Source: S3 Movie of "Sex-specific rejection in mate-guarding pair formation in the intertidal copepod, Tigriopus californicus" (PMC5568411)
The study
In this species an adult male uses his clasping first antennae to hold a potential mate for up to two weeks before copulation. The authors place a target animal in the well of a male (the "capturer"), film the pair for 10 minutes, and measure how often he tries to capture the target and how long each capture lasts. Targets differ in sex, stage, mating status, and whether they are alive or freshly killed.

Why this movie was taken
It is the example with an adult male as target; a companion movie shows an adult female as target. Both animals are adult males and neither is marked, so capturer and target cannot be told apart by label. One well is seen from above in ordinary light, with no fluorescent marker. In the tests, animals were in 400 µL artificial seawater in a 48-well plate on an LED light pad, at about 23°C, recorded at 30 frames per second. The movie plays at actual speed. No clock or scale bar is visible in the first and last frames.

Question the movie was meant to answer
How do an adult male and an adult male target behave towards each other when placed together, and does any contact occur and how long does it last?

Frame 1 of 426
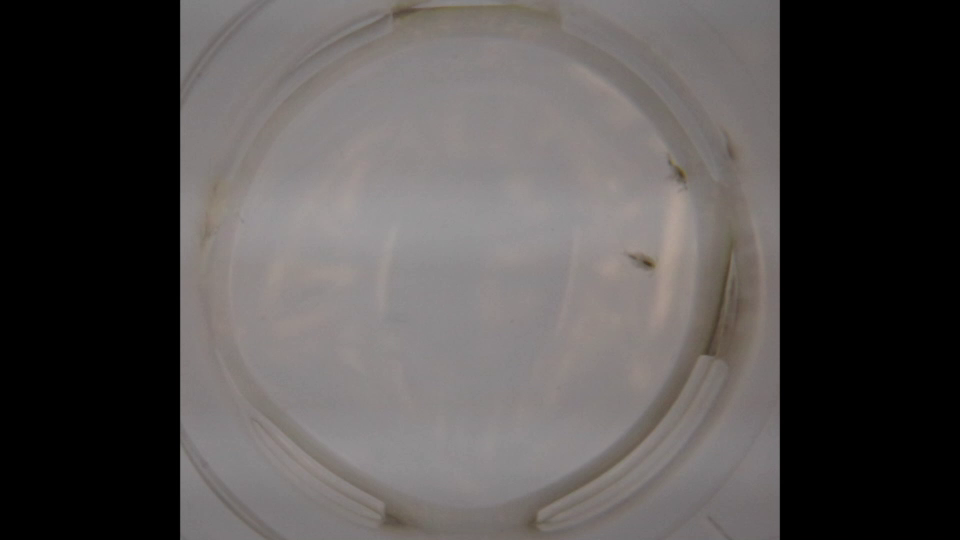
The system is two adult male *Tigriopus californicus*, each a small crustacean that swims with beating thoracic legs and carries first antennae modified into hinged clasping hooks. A male normally uses these hooks to seize a prospective mate and hold her, often while she is still immature, so that he is present when she becomes ready to mate. Because a female mates only once, guarding her early keeps rivals away. Work on *Tigriopus* suggests that males judge a partner partly by touch, through molecules on the body surface, so a male may have to make contact before he can tell what he has met. Placing a male with another male tests where discrimination occurs: he might ignore the target, grasp and quickly release it, or hold on. The target can also affect the outcome by swimming away or struggling free.

At the start the males are unpaired. One is beside the well wall and the other is in more open water, about three body lengths away, with clear water between them, so neither antenna clasp nor body contact is in progress. Their separation alone does not show avoidance. Both are probably swimming or pausing independently, but a single frame cannot show this, nor which is the capturer.

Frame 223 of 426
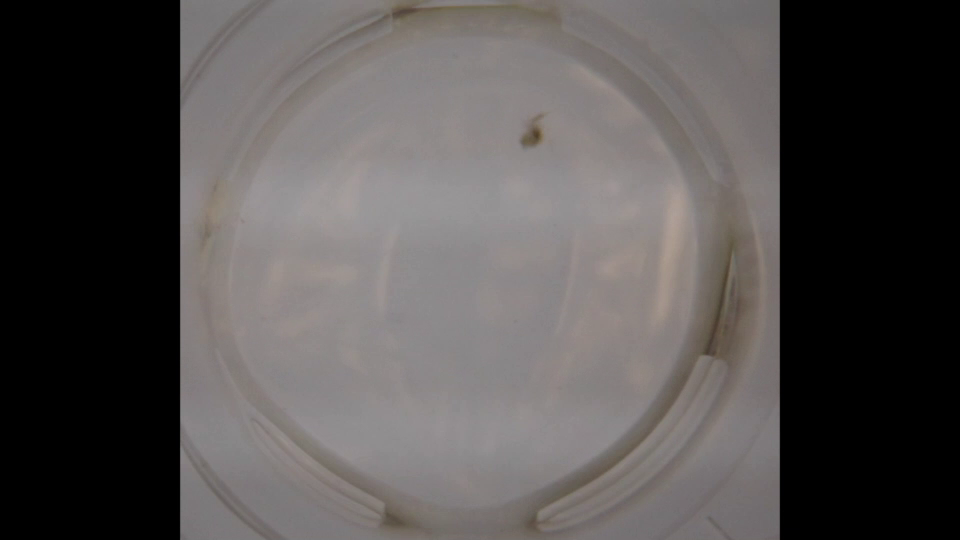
The capturer has sought out the other male, chased him and seized him, so maleness did not protect the target from a capture attempt. Captions name the male beside the wall as the target and the male in more open water as the capturer. They appear over a held still image lasting about 5 seconds, so the males' stillness there is not rest, and live behaviour begins at frame 156.

The capturer first swims toward the wall, turns sharply, and advances in short hops until he is within about a body length of the target, their fine appendages almost bridging the gap. He pauses there about 0.3 seconds, close enough to sense the target's water movements or scent, though nothing here shows which cue he uses. About 1.4 seconds into live footage the target bolts some three body lengths into open water with the capturer directly behind, and from about frame 201 the two move as one unit. The capturer's front end meets the target's tapering rear, so he has probably hooked the target's tail region.

For the remaining 0.7 seconds they stay joined in open water while the target curls tightly and the pair turns, which fits a held male bending against the grip, though the holder's own adjustments could look similar. The hooks are not resolved, so the clasp is inferred from persistent contact. If recognition relies on surface molecules, the capturer can now sample them.

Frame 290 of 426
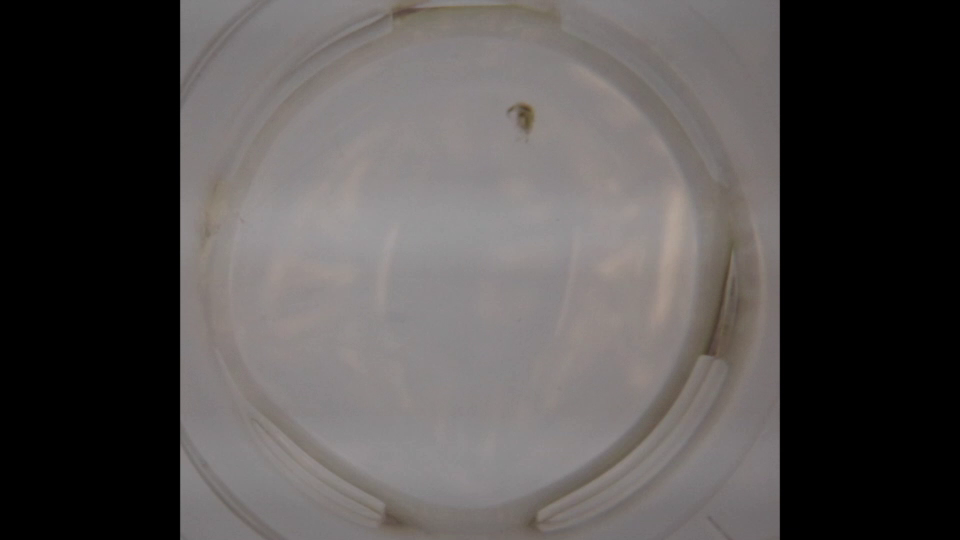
The capturer has kept hold of the target throughout the past 2.2 seconds, so this is one continuous contact, and he appears to have moved from a tail hold to a closer one. The pair first swings round and straightens until the males lie end to end, the target's narrow hind body running to the capturer's front end and the capturer's own tail trailing free. This arrangement fits a grip on the target's tail region. It lasts about 1.3 seconds, with the target arching and then curling up, probably as resistance.

About 0.6 seconds before this frame the pair folds in a single rapid flip, and the capturer's body now arches closely over the target's. One of them shows fine bristles at the end away from the capturer's tail, probably the target's appendages. The posture then barely changes. The capturer has probably worked forward along the target, as a guarding male must do to reach the back of the head shield, but the point of attachment is too small to see.

The target may have stopped struggling, or both may be pausing. The pair has shifted by about half a body length, so the struggle has been bending and turning rather than swimming. Any surface cue of sex has not yet made the capturer let go.

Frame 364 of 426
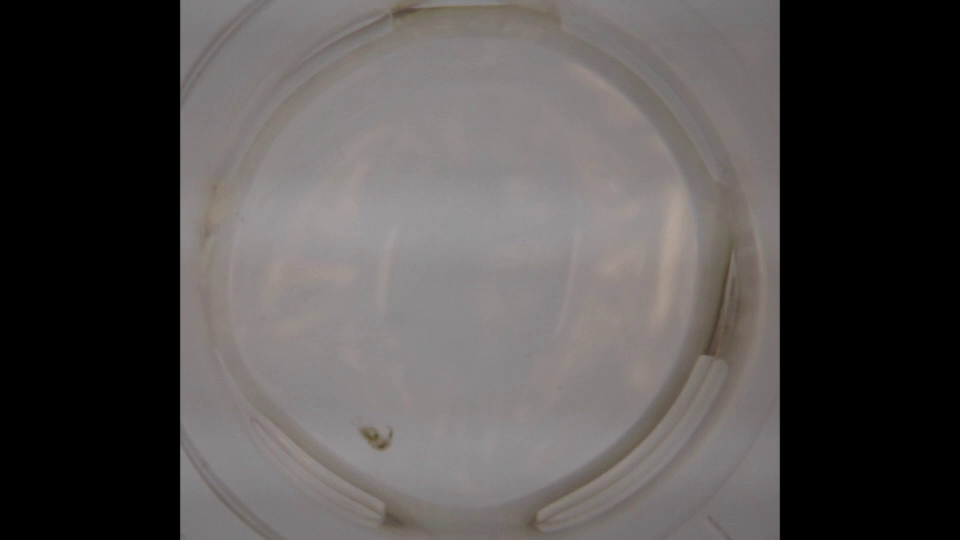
The pair has swum across most of the well while still joined, so this is the same capture and not a new one. The quiet hold lasts another 0.4 seconds, making about a second in all. The pair then bursts into motion, first to the near wall, then by a zigzag course to the opposite side, about eight body lengths away, in one second. Taking a standard well of about 11 mm, that is roughly 8 mm per second in net distance and nearly twice that along the path. The thoracic legs of one or both males must drive this. Part of the way they travel side by side with a narrow gap between their bodies, but they move and turn in step, so a grip probably still links them. A burst by a target trying to shake off his holder would explain it, although the capturer may also be swimming.

The pair then halts for the last second. The two bodies, closely folded at first, open into a V and close again while the bundle stays in place. This fits a held male bending against the grip, or a holder adjusting his clasp. Contact now exceeds 5 seconds, so the capturer has neither rejected the target at first touch nor visibly settled into a stable guarding posture.

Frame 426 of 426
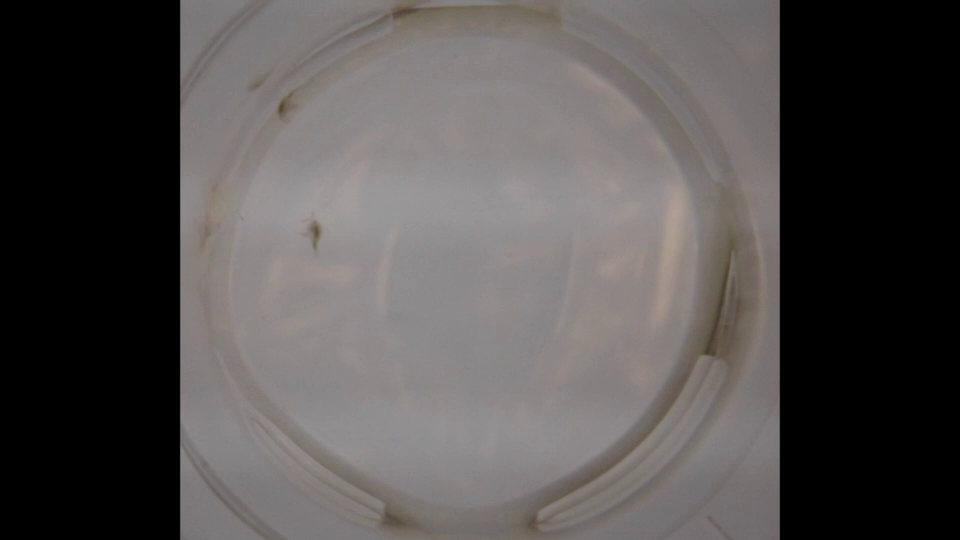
The two males have separated, ending a hold of about 6.7 seconds without lasting guarding, at least within this clip. Before that the joined pair drops to the wall and grapples for about 0.7 seconds: the bodies pull nearly straight apart, snap together and roll, probably the target wrenching against the grip. The pair then shoots off along the wall side by side. At frame 402, about 8.2 seconds into live footage, one male surges ahead and the link is gone.

The male that surged stops after about two body lengths and then hangs in open water with his appendages spread, not pursuing for the last 0.6 seconds. The other swims past him and darts to and along the wall in short bursts, reaching more than four body lengths away and pausing there, before turning back about one body length in the final frames. Going by a slight difference in body tint followed through the struggle, the male that stops is probably the capturer and the male that darts off the target, but the tint no longer separates them afterwards.

The target's departure looks more like flight than a drift apart, and the vigorous swimming just before suggests he broke the grip. The capturer could equally have let go after sampling an unsuitable partner, since the hooks cannot be seen opening or slipping.

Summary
Male *Tigriopus* hold immature females until they mature, and females are known to mate only once (PMC3298550), so seizing a mate early pays. Here a capturer seized another adult male, held him, and lost or released him. Captions over the opening image identify the two.

The first 5 seconds are a held still image; live behaviour starts at frame 156 and spans 9 seconds. The capturer swims to the target, pauses within a body length, and follows as the target bolts at about 1.4 live seconds. From about frame 201 they move as one, the capturer's front end at the target's tail region. They lie end to end, then fold at frame 271 into a closer hold that stays quiet for about a second. At frame 302 the joined pair swims across the well in one second, pauses, grapples beside the wall, and swims off side by side. They part at frame 402, and one darts away along the wall.

The antennal clasp is never resolved, so the hold is inferred from unbroken contact and joint movement.

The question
Largely answered for this pair. The named capturer approached and captured the target, and contact ran without a visible break from about frame 201 to 401, about 6.7 seconds. Maleness did not prevent capture, and capture did not become lasting guarding. Whether the target broke free or the capturer let go is not shown. In the companion female movie, the male's contact, once established, lasts more than 11 seconds and continues to the end of the clip. In the mated-female movie the pair also separates, after 6 seconds according to its caption. A short hold is therefore not unique to male targets, and single examples cannot establish discrimination.

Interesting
1. The target's resistance may end the hold. It comes in bouts: curling after capture, a swim of about eight body lengths in one second (roughly 8 mm per second if the well is 11 mm wide), grappling at the wall, then a surge just before separation. Moderate confidence for the bouts, low for the cause, because who powers the swimming is unseen. Film leg strokes at high speed with one male marked, and compare freshly killed targets.

2. The capturer seems to take the tail first and then move up the body. The end-to-end posture gives way to a closer, overlapping one, and captions to the slow-motion versions describe a tail hold followed by crawling along the back. Moderate confidence. Closer imaging could test whether males are lost before the grip reaches the head shield.

3. After separation one male, probably the capturer, stays still while the other, probably the target, darts over four body lengths away and then turns partly back. The capturer may have lost interest or be recovering. Low confidence, from 0.8 seconds and an identity based on faint tint. Compare recapture delays for the same male, a new male and a female.

